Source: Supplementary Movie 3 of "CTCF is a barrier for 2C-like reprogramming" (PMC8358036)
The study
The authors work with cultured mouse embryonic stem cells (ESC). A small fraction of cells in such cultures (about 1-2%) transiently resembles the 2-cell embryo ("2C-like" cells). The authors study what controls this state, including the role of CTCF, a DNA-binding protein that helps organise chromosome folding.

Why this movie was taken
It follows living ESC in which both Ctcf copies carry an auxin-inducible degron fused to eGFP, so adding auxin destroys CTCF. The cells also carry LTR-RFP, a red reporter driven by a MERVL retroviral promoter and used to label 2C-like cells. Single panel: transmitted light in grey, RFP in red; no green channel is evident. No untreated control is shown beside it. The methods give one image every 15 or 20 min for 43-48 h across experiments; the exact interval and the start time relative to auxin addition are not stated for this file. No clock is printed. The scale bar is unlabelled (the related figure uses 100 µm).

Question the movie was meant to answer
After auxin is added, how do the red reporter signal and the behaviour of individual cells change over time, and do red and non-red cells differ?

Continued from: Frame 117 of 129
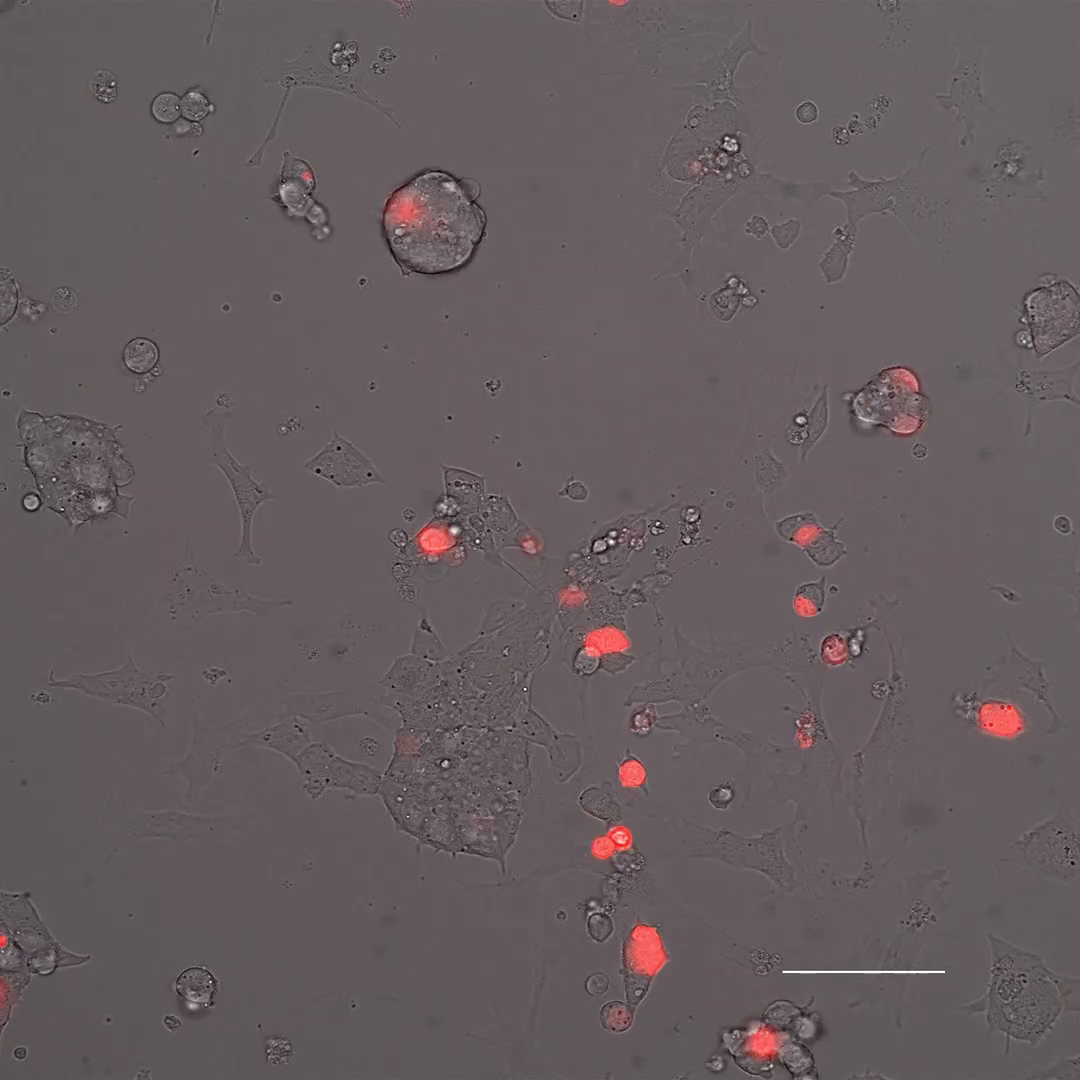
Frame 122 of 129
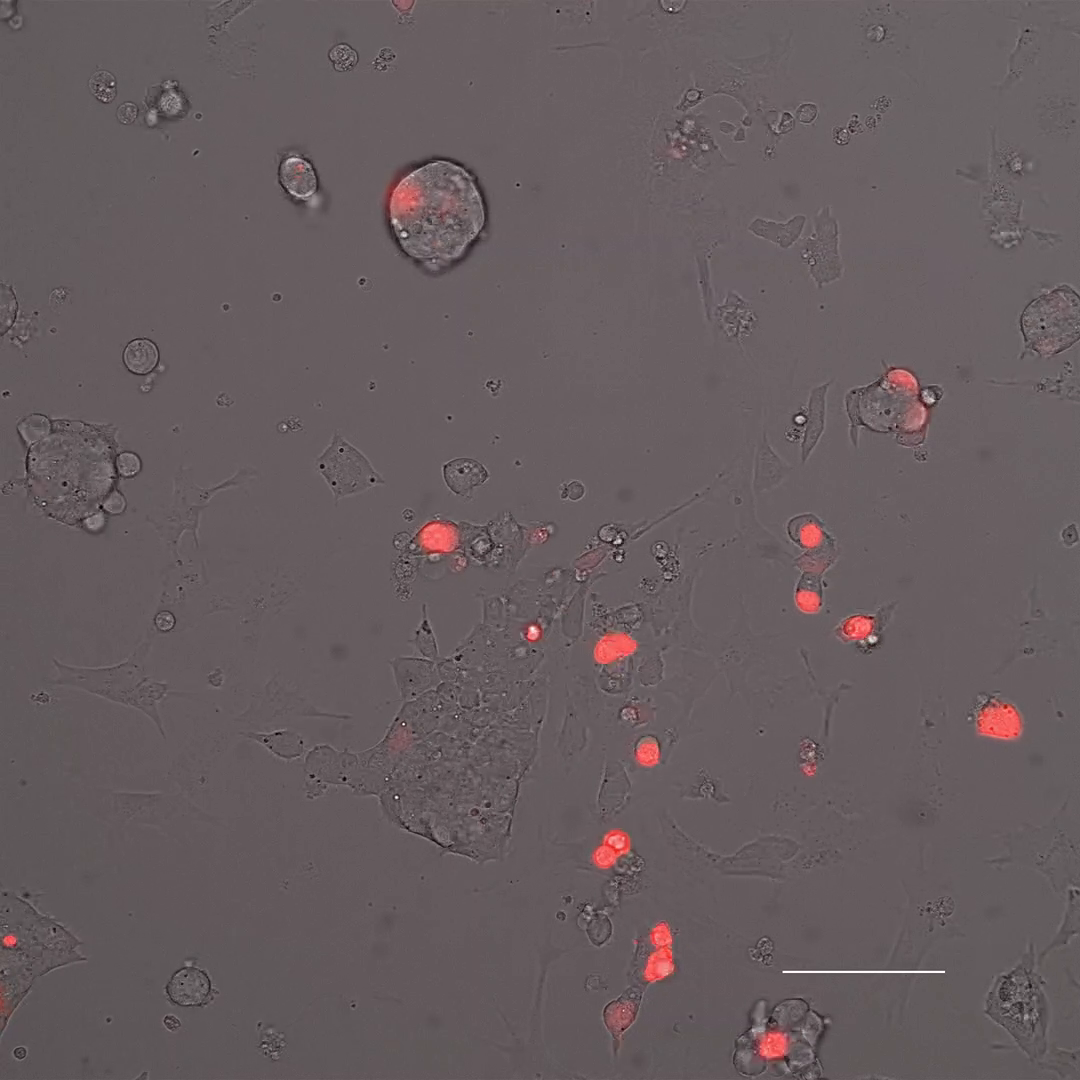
Reporter-positive cells change brightness for two reasons, contraction in some and new RFP in others. Above the large flat colony, a dim positive cell contracts into a small, bright sphere within roughly 40 min while its total signal hardly changes, so this is concentration, perhaps with early apoptosis. On the right, the vacuolated cell behaves oppositely: it becomes angular and its total RFP nearly doubles without shrinking, so synthesis is likely.

The strongly positive cell in the lower chain stretches from a polygon into a narrow, curved form, then resolves into two rounded lobes within the last interval. Division is possible, but without a preceding round mitotic phase, constriction or early fragmentation is at least as plausible. Its weakly positive companion re-spreads into a smooth teardrop, so it was alive, and its RFP rises as it enlarges.

The two small bright bodies keep their shape and total RFP, supporting intact membranes.

A largely negative colony at the left rounds up and progressively forms spheres at its margin, by blebbing or loosening of cells, so such changes are not confined to reporter-positive cells.

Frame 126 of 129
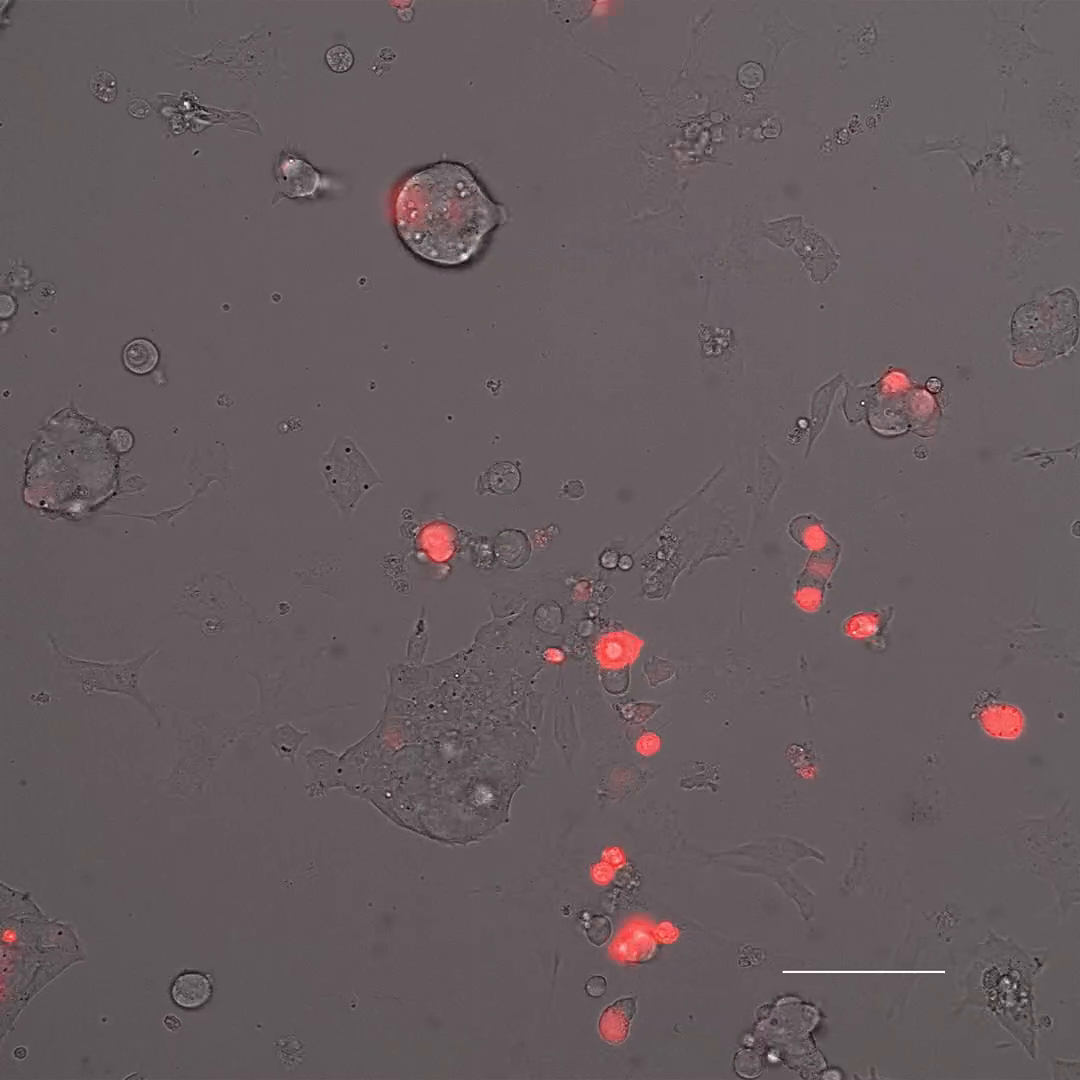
The strongly positive cell in the lower chain is probably fragmenting rather than dividing. Its lobes pull apart into unequal RFP-bearing bodies, briefly linked by a thin strand, with an RFP-negative cell between them. A large positive mass then appears there within one interval, too fast for new RFP synthesis, so a floating cell or cluster may have settled on top. The positive cell in the lower-edge cluster vanished within one interval just before this, after many hours of slowly rising RFP, through lysis or detachment; whether it is the new arrival cannot be told. Below the fragments, the teardrop-shaped companion keeps brightening while attached.

Below the bright group, a spread, previously RFP-negative cell gains faint RFP without contracting, which favours MERVL activation. The left colony, until now essentially RFP-negative, also gains a faint patch in a marginal cell.

That colony loses most of its marginal spheres and smooths, so the earlier loss of cohesion was probably largely reversible blebbing or loose contact. The large flat colony also smooths and bulges at its lower margin, while its weak RFP patch stays confined.

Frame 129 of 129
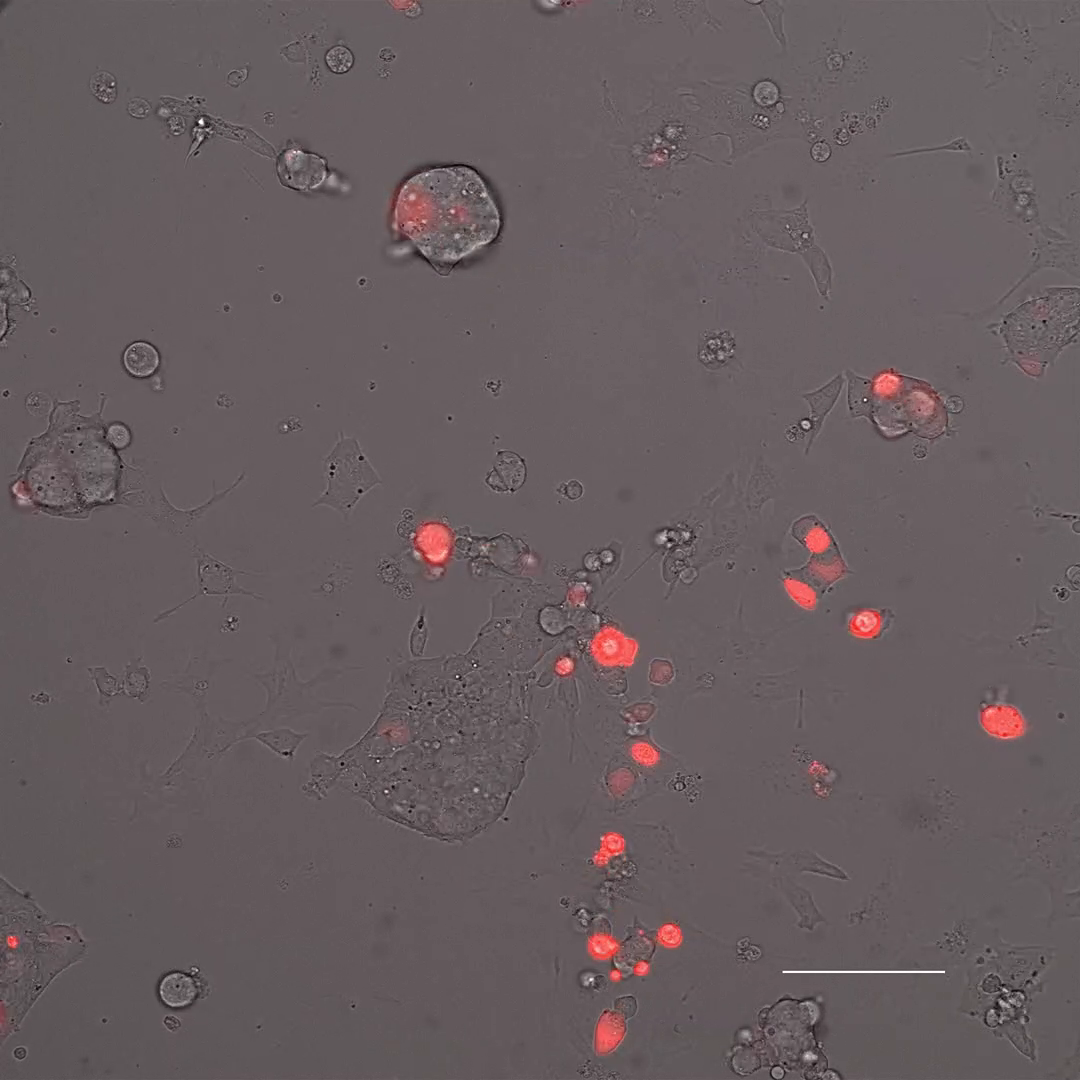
Reporter-positive cells are still dying, recovering and switching on in this last 45-60 min. Of the two small bright bodies, the lower breaks into RFP-bearing pieces and the pair loses about a quarter of its RFP, so they were probably apoptotic. The blurred mass separates into a bright sphere and smaller RFP-bearing bodies around an RFP-negative, granular one, which fits a loose cluster or fragments settling. Meanwhile, the sphere above the newly positive spread cell flattens into an oval, and the lowest cell of the right-hand three-cell chain stretches into a spindle; both keep their RFP. The teardrop-shaped companion is now strongly positive and the left colony's marginal patch is clearer, so MERVL activation probably continues. The newly positive spread cell gains signal too, although it also looks more compact.

Over roughly 32-43 h, RFP-bearing objects, cells and fragments together, rise from about 3-4 to about 26, far more than the cell-covered area, which grows by less than half. Apparent new activation explains much of this, plus some arrivals. That fits CTCF loss favouring the 2C-like state, but without a matched untreated control it cannot show cause. Death affects both reporter states, so RFP alone does not predict a cell's fate.

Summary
Mouse ESC normally keep MERVL silent. LTR-RFP reports when that silencing lifts, while auxin degrades CTCF, which helps set chromatin loops. CTCF loss itself is not visible here. With 15-20 min per frame, the movie spans about 32-43 h. At the start, RFP was clear in only a few cells, and two of these brightened severalfold within hours. From about frame 41, new patches rose in the central cluster; from frames 74-94 (18-31 h), more cells and colony patches became positive. RFP-bearing objects (cells and fragments) rose from about 3-4 to about 26, while cell-covered area grew by less than half. Gains in total RFP without shrinkage, as in the lower-chain cell (frames 104-117), the right-hand colony and the vacuolated cell on the right (frames 111-121), suggest new MERVL activation; contraction without gain in total RFP (one cell, frames 116-120) and arriving cells explain other changes. Some positive cells rounded and then re-spread. Others lost most of their RFP within one frame, probably through membrane rupture. RFP-negative cells divided, spread and also fragmented.

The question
The movie answers this partly. Reporter-positive cells increase over time, mostly as separate cells or local patches rather than a synchronous wave. In the study's movie of wild-type reporter ESC (Supplementary Movie 2), filmed without CTCF degradation, RFP-positive area instead falls about fivefold while nuclei multiply. That contrast supports an effect of CTCF loss, but it is one field of another line, imaged differently and centred on positive cells, so cause is not shown. Other work reports that CTCF depletion induces 2C-like conversion (PMC13484482). Individual positive cells may persist, round up, re-spread or die. RFP-negative cells do the same, so no behaviour belongs only to one state. A clear normal division was seen in a negative cell; none was certain in a positive one. Positive cells are more often compact, and large spread colonies stay mostly negative, but this was not quantified. Relative death rates cannot be judged, because dying cells lose RFP and floating cells come and go. In other ESC work, DUX rather than MERVL activation itself causes cell death (PMC12716392), which fits the mixed fates of reporter-positive cells.

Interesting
First, a vacuolated positive cell stays at nearly the same place near the right edge from frame 1 to 129. It may cycle slowly or have arrested, but positive round bodies emerged beside it and left (frames 37-38 and 57-58), so division followed by loss of a daughter is possible. Confidence is low to moderate; nuclear tracking with a FUCCI cell-cycle reporter would test this.

Second, RFP stays patchy within colonies and often starts near their margins (right-hand colony, dome, left colony), although the dome's patch later enlarged several-fold inward. Low adhesion or local signalling could favour activation, or positive cells could be sorted outward. Patchiness is clear; marginal bias is uncertain. Three-dimensional imaging with E-cadherin and lineage labels, plus micropatterned colonies, could separate these.

Third, some positive cells round up and recover, so rounding is not a reliable sign of death. Actomyosin or adhesion may change with reporter state, although negative cells also do this. Reversibility is supported by the right-edge cell and the lower-chain companion; a link to state is speculative. Caspase and membrane-integrity dyes, a constitutive volume marker and myosin inhibition, with untreated controls, would help.

